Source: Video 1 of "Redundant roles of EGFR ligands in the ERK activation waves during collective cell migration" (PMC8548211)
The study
The authors knock out EGFR ligand genes, singly and in combination, in MDCK cells (a dog kidney epithelial line), and follow ERK activity and migration after a silicone confinement is removed.

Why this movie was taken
It compares wild type with the knockout lines in the confinement release assay. Cells express EKARrEV-NLS, a nuclear FRET biosensor for ERK, so the objects seen are nuclei. Golden pseudo-colour shows the FRET/CFP ratio (ERK activity); the colour scale is not in the frames, paler presumably meaning higher. Labelled panels, left column from top: WT, dHBEGF, dEREG, DKO (EGF/HBEGF), QKO, dADAM17; right column: dEGF, dTGFα, dEGFR, TKO (EGF/HBEGF/TGFα), 4KO. QKO and 4KO both lack EGF, HBEGF, TGFα and EREG (knocked out sequentially or simultaneously). Open space is to the right of each sheet. Serum-free medium; wide-field, one frame per 2 min, clock 00:00 to 11:58 (h:min). Scale bar 100 µm.

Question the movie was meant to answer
How does ERK activity vary in space and time in each sheet, how far do the cells move, and does either differ between lines?

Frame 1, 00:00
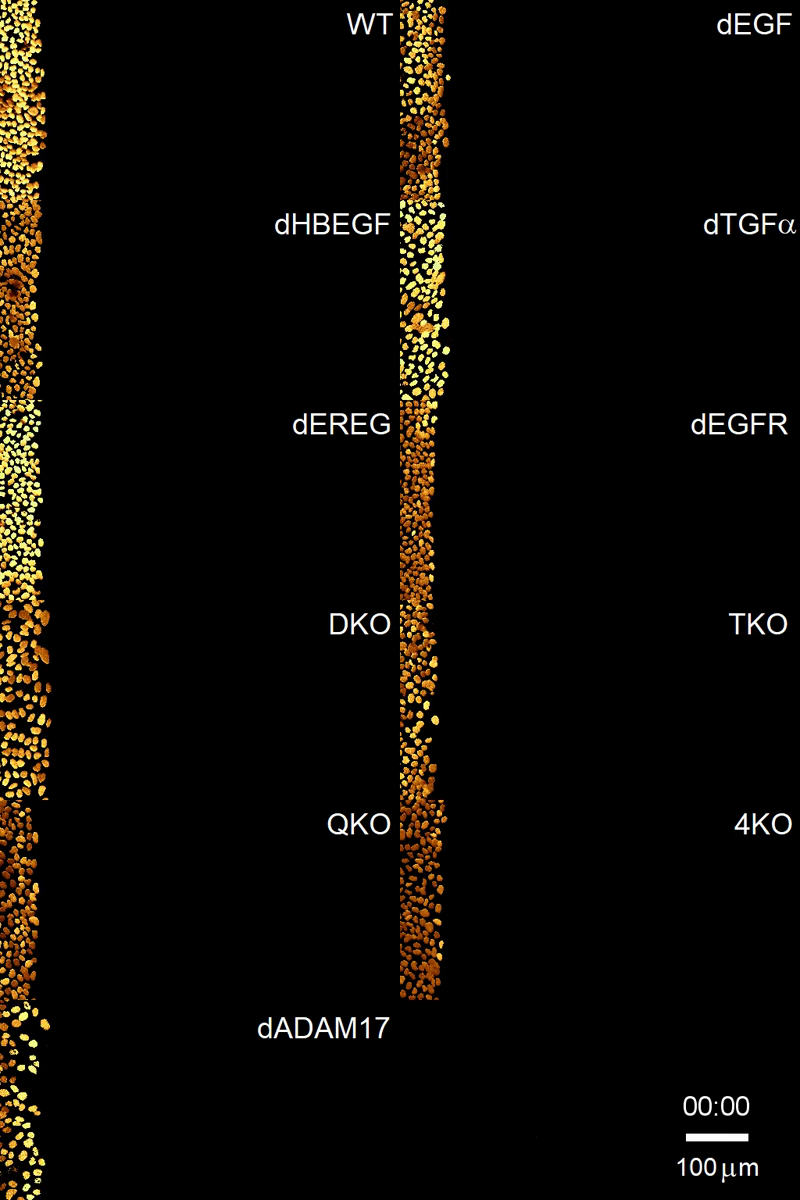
Each panel is the free margin of an MDCK epithelium, where cells talk to one another through EGFR. MDCK cells make EGF, HBEGF, TGFα and EREG as membrane-anchored precursors. Sheddases such as ADAM17 release them to act on the same cell or its neighbours, and EGFR then drives Ras, Raf, MEK and ERK. In earlier work on wild-type MDCK, ERK activation spread from the leading edge back into the sheet as waves, with stretch, EGFR signalling and contraction passing from cell to cell (PMC9573968). In serum-free medium the cells depend largely on their own ligands, so the knockouts ask which ones sustain this relay.

At time zero each sheet still ends at a fairly straight margin, but the cells have probably already sensed the release. In dEGFR, dHBEGF, QKO, 4KO and dADAM17 the outermost cells are more ERK-active than those behind them, most sharply in dEGFR, where little more than the front row is raised. Overall ERK differs too: it is high in dEREG and dTGFα and in many WT and dADAM17 cells, low in QKO, 4KO and the dEGFR interior, and intermediate or patchy in dHBEGF, dEGF, TKO and DKO. DKO nuclei are more widely spaced, so density may contribute. One frame cannot separate a resting level from a response to release, or genotype from field-to-field variation.

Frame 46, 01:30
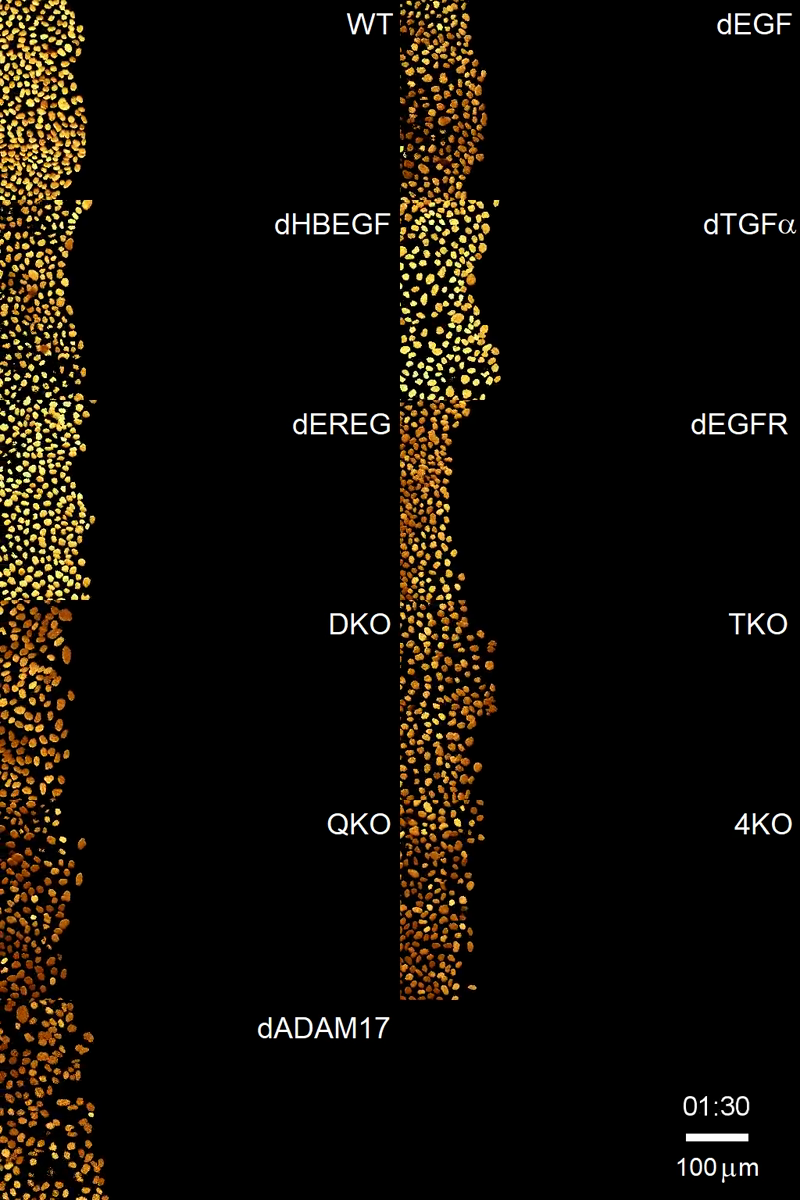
The sheets first lose and then regain ERK activity as they begin to migrate. Within about 20 min ERK falls behind the margin in nearly every line that started high, including WT, dTGFα, dEGF, DKO, TKO and, less deeply, dEREG, so much of the time-zero activity was a transient, perhaps from release. Recovery is clearest from the edge inward in dHBEGF: cells near the margin are active by about 00:12 and those 50–60 µm further back by 00:40, roughly 2 µm/min. WT and dEGF recover in the same order by about 00:55, while dEREG and dTGFα recover almost together by 00:36. This fits edge cells spreading, pulling on followers and probably triggering ligand release, and no single ligand is required for it.

DKO regains much of its starting level by about 00:55, QKO recovers weakly, and dADAM17 fades between 00:30 and 01:00. The 4KO and dEGFR interiors stay low for over an hour and are only now rising, suggesting slow ERK input outside these ligands or this receptor.

Margins advance about 50–65 µm in WT and the single-ligand knockouts, about 75 µm in TKO and dADAM17, about 45 µm in QKO and 4KO, and only about 30 µm in DKO and dEGFR. In dADAM17 nearly the whole visible sheet shifts with the margin from the start, so this is not leader-cell advance alone, and a shift of the field cannot be excluded.

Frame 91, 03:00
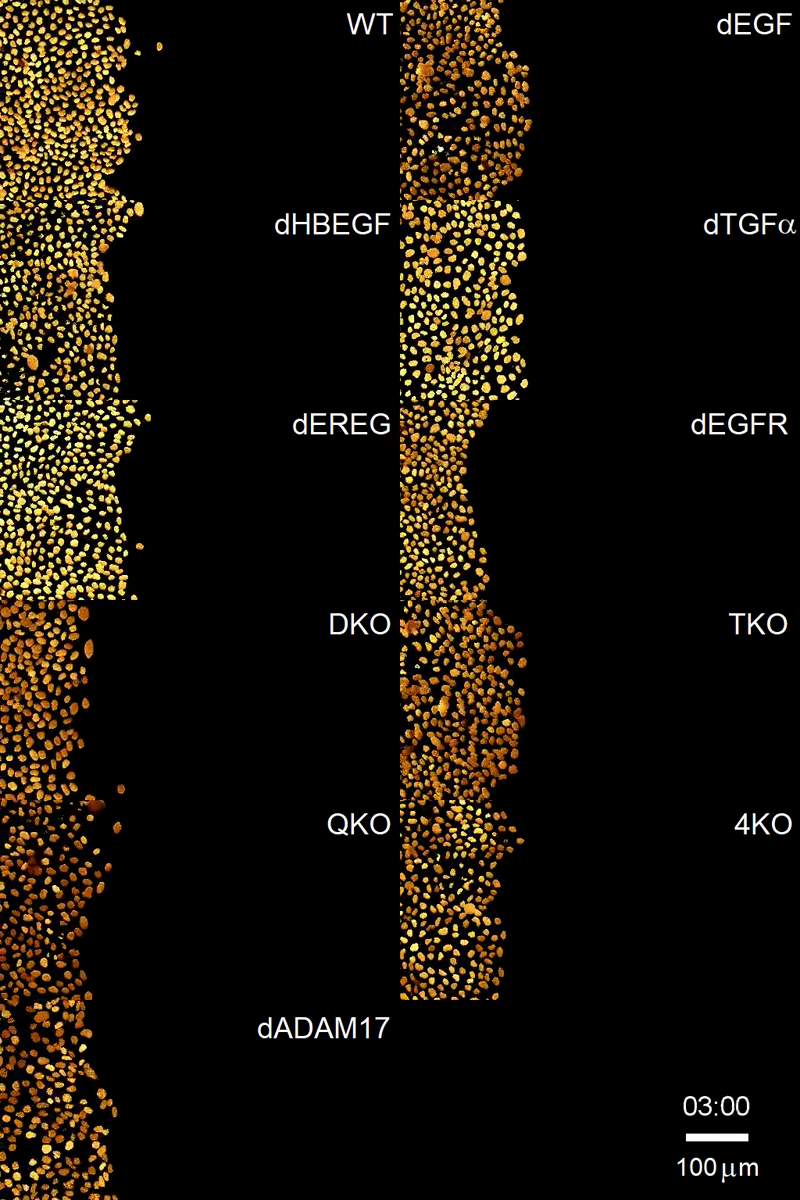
ERK activity and migration are now separating across the lines. WT, dHBEGF, dEREG and dTGFα keep ERK fairly high, with patchy neighbours, and advance about another 55–75 µm, as expected if the remaining ligands can replace any one of these. dEGF moves about 60 µm although most of its nuclei stay ERK-low, and TKO gains about 50 µm with a dark margin, so average ERK level does not set speed alone. 4KO also gains about 50 µm, ahead of QKO and dEGFR at about 35–40 and DKO at under 30. dADAM17 slows abruptly to about 15 µm, so its early lead was not sustained, although some of its nuclei regain ERK.

ERK rises across dEGFR and 4KO from about 01:40, peaks near 02:30 and remains above its starting level in both, while QKO stays dark despite lacking the same four ligands as 4KO. Clonal differences or compensation are likely; other receptors, such as ErbB3/4 or Met, might feed ERK, but this is a guess. In dEGFR the outer cells rise before those at the rear of the strip, by roughly 20 min, whereas the 4KO rise is broad with no consistent order.

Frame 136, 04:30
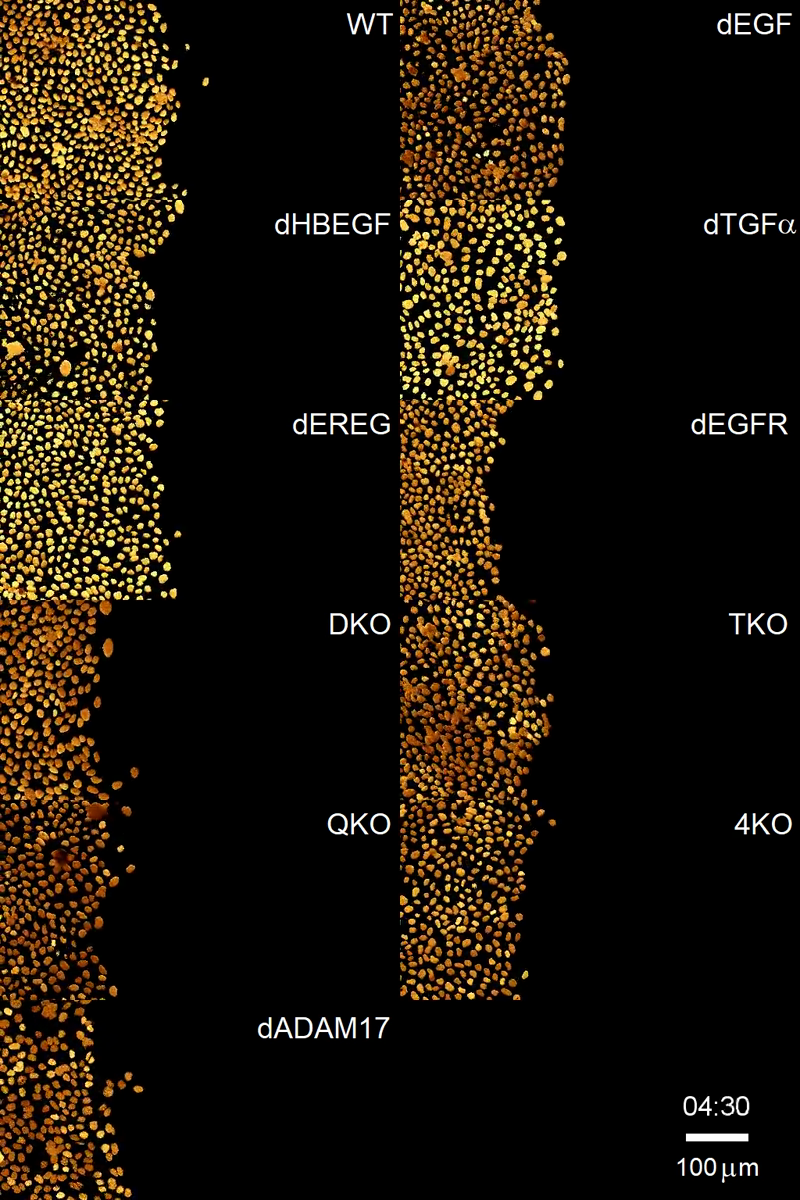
Two migration regimes are now clear. WT and all four single-ligand knockouts advance about another 55–70 µm, near their previous pace, so the remaining ligands still sustain movement when any one is missing. ERK stays high in dEREG and dTGFα and patchy in WT and dHBEGF. dEGF keeps pace with a largely ERK-low sheet, so sustained high ERK is not needed for this speed; brief or local pulses may be enough.

TKO slows to about 35–40 µm, similar to 4KO. Cells near its margin activate ERK around 03:16–03:30, fall dark by about 03:44–04:00, then partly reactivate by 04:30. EREG might drive these local pulses, but they do not visibly spread through the sheet. DKO, QKO and dEGFR gain only about 25–30 µm.

dADAM17 gains about 20 µm, while a few cells project ahead of its margin, yet it shows a slow relay: cells close to the margin fire around 03:10–03:25, and activity then lies in cells progressively further back until about 04:20, at roughly 2 µm/min. ADAM17 is therefore not essential for short-range transfer here; another sheddase may contribute.

The 4KO rise settles to a plateau still above its starting level, so ERK input without these four ligands lasts for hours.

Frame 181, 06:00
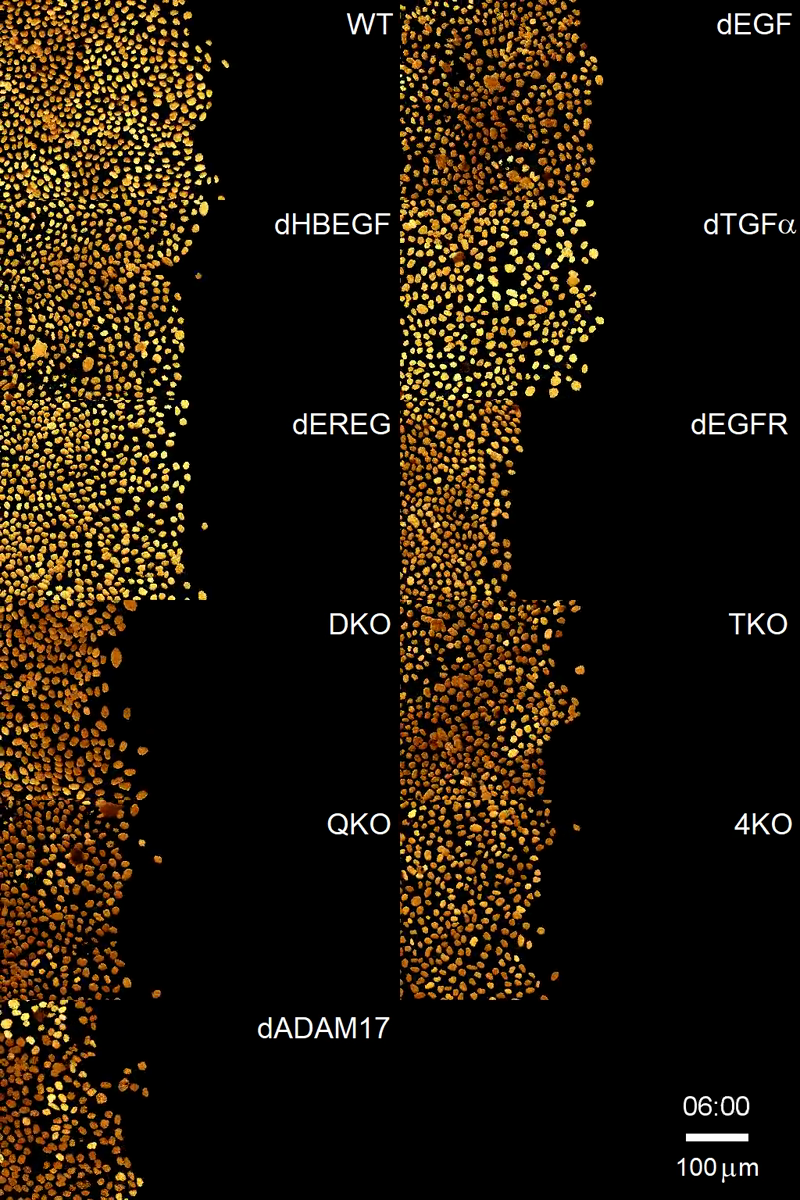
A strong relay of ERK activity now travels inward in TKO, which keeps EREG. The ERK-high patch at its margin at 04:30 appears in cells progressively further back by 05:00 and reaches the rear of the visible strip by about 05:16–05:30, roughly 2–3 µm/min, then fades. The edge cells fire again by 05:44–06:00. EREG probably sustains this relay, each cell releasing enough to activate the next.

TKO is not alone. dADAM17 cells behind its margin light up around 05:06–05:20 and the band lies well inside the sheet by 06:00, while a separate cluster flares at the rear. DKO passes a small burst inward between about 05:10 and 05:50. WT and the single-ligand knockouts also begin a shallow inward drift of activity on an already raised background, clearest in dEGF, and dEGFR shows a fainter one. Only 4KO shows scattered activity without direction, and QKO has no clear band.

WT, dHBEGF, dEGF and dTGFα still lead, gaining about 45–55 µm, but dEREG slows to about 30 µm as ERK dims somewhat behind its margin. TKO, DKO and QKO gain about 30 µm, dEGFR 25–30, 4KO slightly over 20, and dADAM17 under 10.

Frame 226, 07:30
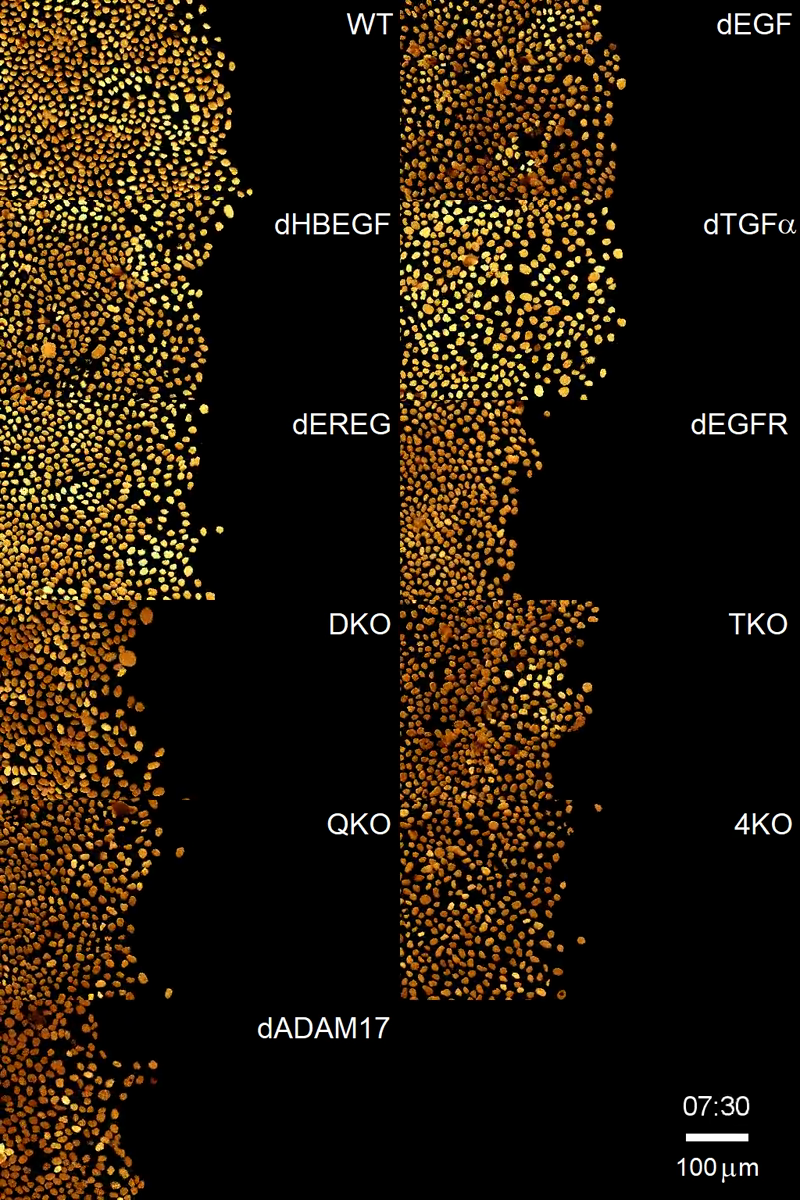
ERK relays now repeat in most lines while the fastest sheets slow. In TKO, cells that fired at the edge by 06:00 pass activity inward by 06:30–06:44; it largely fades by 07:00, and the edge fires again at 07:16, about 80 minutes after the last round. That interval probably combines ERK negative feedback with the time cells need to pull on followers and release ligand again. dTGFα cells carry a broader wave: ERK is highest near the margin around 06:30, mid-sheet by 07:00 and toward the rear by 07:30, while edge cells dim. WT cells send oblique bands inward at about 2.5–3 µm/min, and dHBEGF fires in mid-sheet around 06:20–06:50. dEREG cells reactivate near the margin by 07:30, so EREG is replaceable.

DKO passes a band from near its margin into the sheet between about 06:50 and 07:35. In QKO, a group just behind the margin at 06:40 shifts inward by about 07:10, and edge cells then fire separately, so short relays occur even without the four ligands. dADAM17 shows scattered bursts and dEGFR stays nearly uniform. 4KO dims all at once near 06:34, probably an imaging step.

WT, dHBEGF, dEGF, dTGFα, DKO, QKO and 4KO gain about 30–35 µm, dEREG and TKO about 20–25, and dEGFR and dADAM17 about 15, so high ERK does not prevent slowing.

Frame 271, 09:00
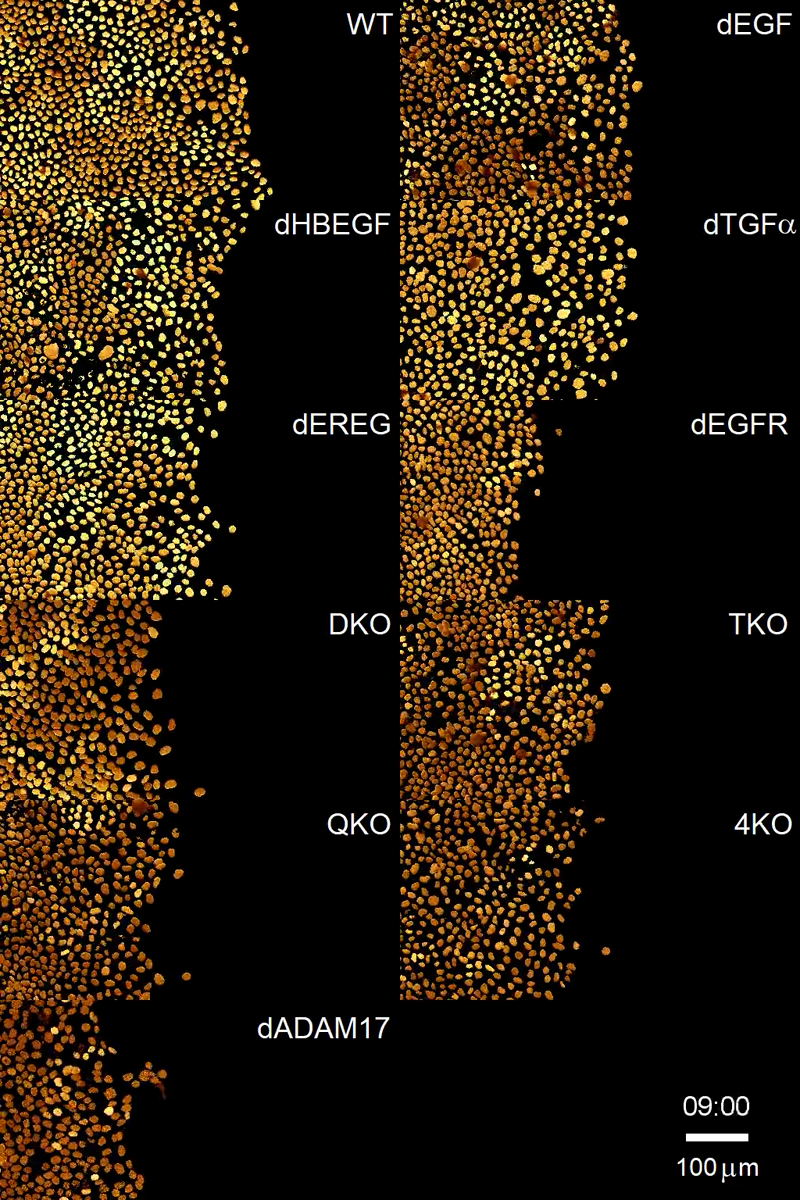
Repeated ERK relays continue even as every sheet slows, so the signalling rhythm outlasts fast migration. WT now shows it strongly: bands leave the margin around 07:45, reach mid-sheet by about 09:00 and leave dimmer cells in front. In dTGFα, edge cells fire again around 07:44–08:00 and activity moves into the mid-sheet by 08:30. dHBEGF cells switch on near the margin around 08:16–08:30, and by 09:00 the active band lies further back. dEGF clusters appear in mid-sheet by 08:30 and shift inward. No single ligand is therefore indispensable. TKO cells start another round at the edge by 08:16–08:30 and pass it inward by 09:00, with EREG as the likely carrier.

DKO, without EGF or HBEGF, relays too: cells near its margin at about 07:38 are followed by others further back at 08:00 and a strong rear cluster by 08:26. More surprisingly, dEGFR cells near the margin fire around 08:02 and the active group lies deeper by 08:40, fainter and slower than in WT. Another ErbB receptor or incomplete loss could carry it; both are guesses. QKO and 4KO show small groups with a weak inward shift, while the cells projecting from the dADAM17 margin fire around 07:40–08:15 without passing it back.

WT and DKO gain about 35 µm, dHBEGF, TKO, QKO and dEGF nearly 30, 4KO, dTGFα and dEREG 15–20, and dEGFR and dADAM17 under 10.

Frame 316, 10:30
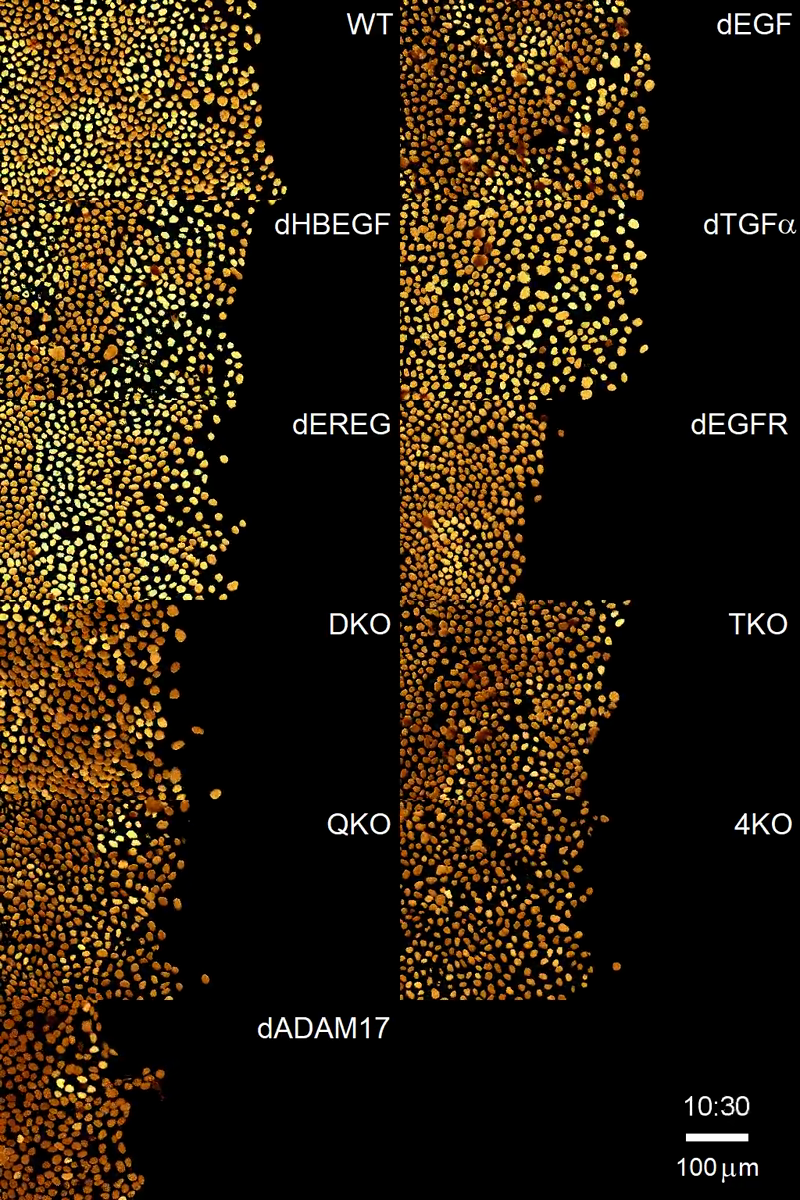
WT, dEREG and dHBEGF now give the clearest ERK relays of the movie. In dEREG, activity fills the cells behind the margin from about 09:00 to 09:40, then travels inward as a band parallel to the edge at roughly 2–2.5 µm/min, leaving dimmer cells in front. WT bands cross the sheet at 2.5–3 µm/min. The TKO pace is similar, although EREG is the ligand left there and the one missing in dEREG, so ligand identity probably matters less than the cell-to-cell cycle of EGFR activation, contraction and shedding.

New rounds also start at the edge in dHBEGF, around 10:00, and in dEGF by 10:30, where margin cells rise above a mostly ERK-low interior. TKO edge cells fire by 09:44, pass activity inward by 10:00, then dim. DKO carries a band inward between about 09:15 and 10:15. dEGFR fires near its margin around 09:06 and the activity lies deeper by 09:34–10:00, so its relay repeats.

In QKO a few cells behind the margin switch on around 10:20, and within 20 minutes the group has widened and begun to shift inward. dADAM17 cells instead fire in a compact group that stays put from about 09:15 to 10:30. A dying neighbour might trigger such bursts, as in MCF10A sheets (PMC11308913), but that is a guess. 4KO shows only a weak inward drift.

Most sheets gain about 15–25 µm, dEGFR about 10, and dADAM17 has stalled.

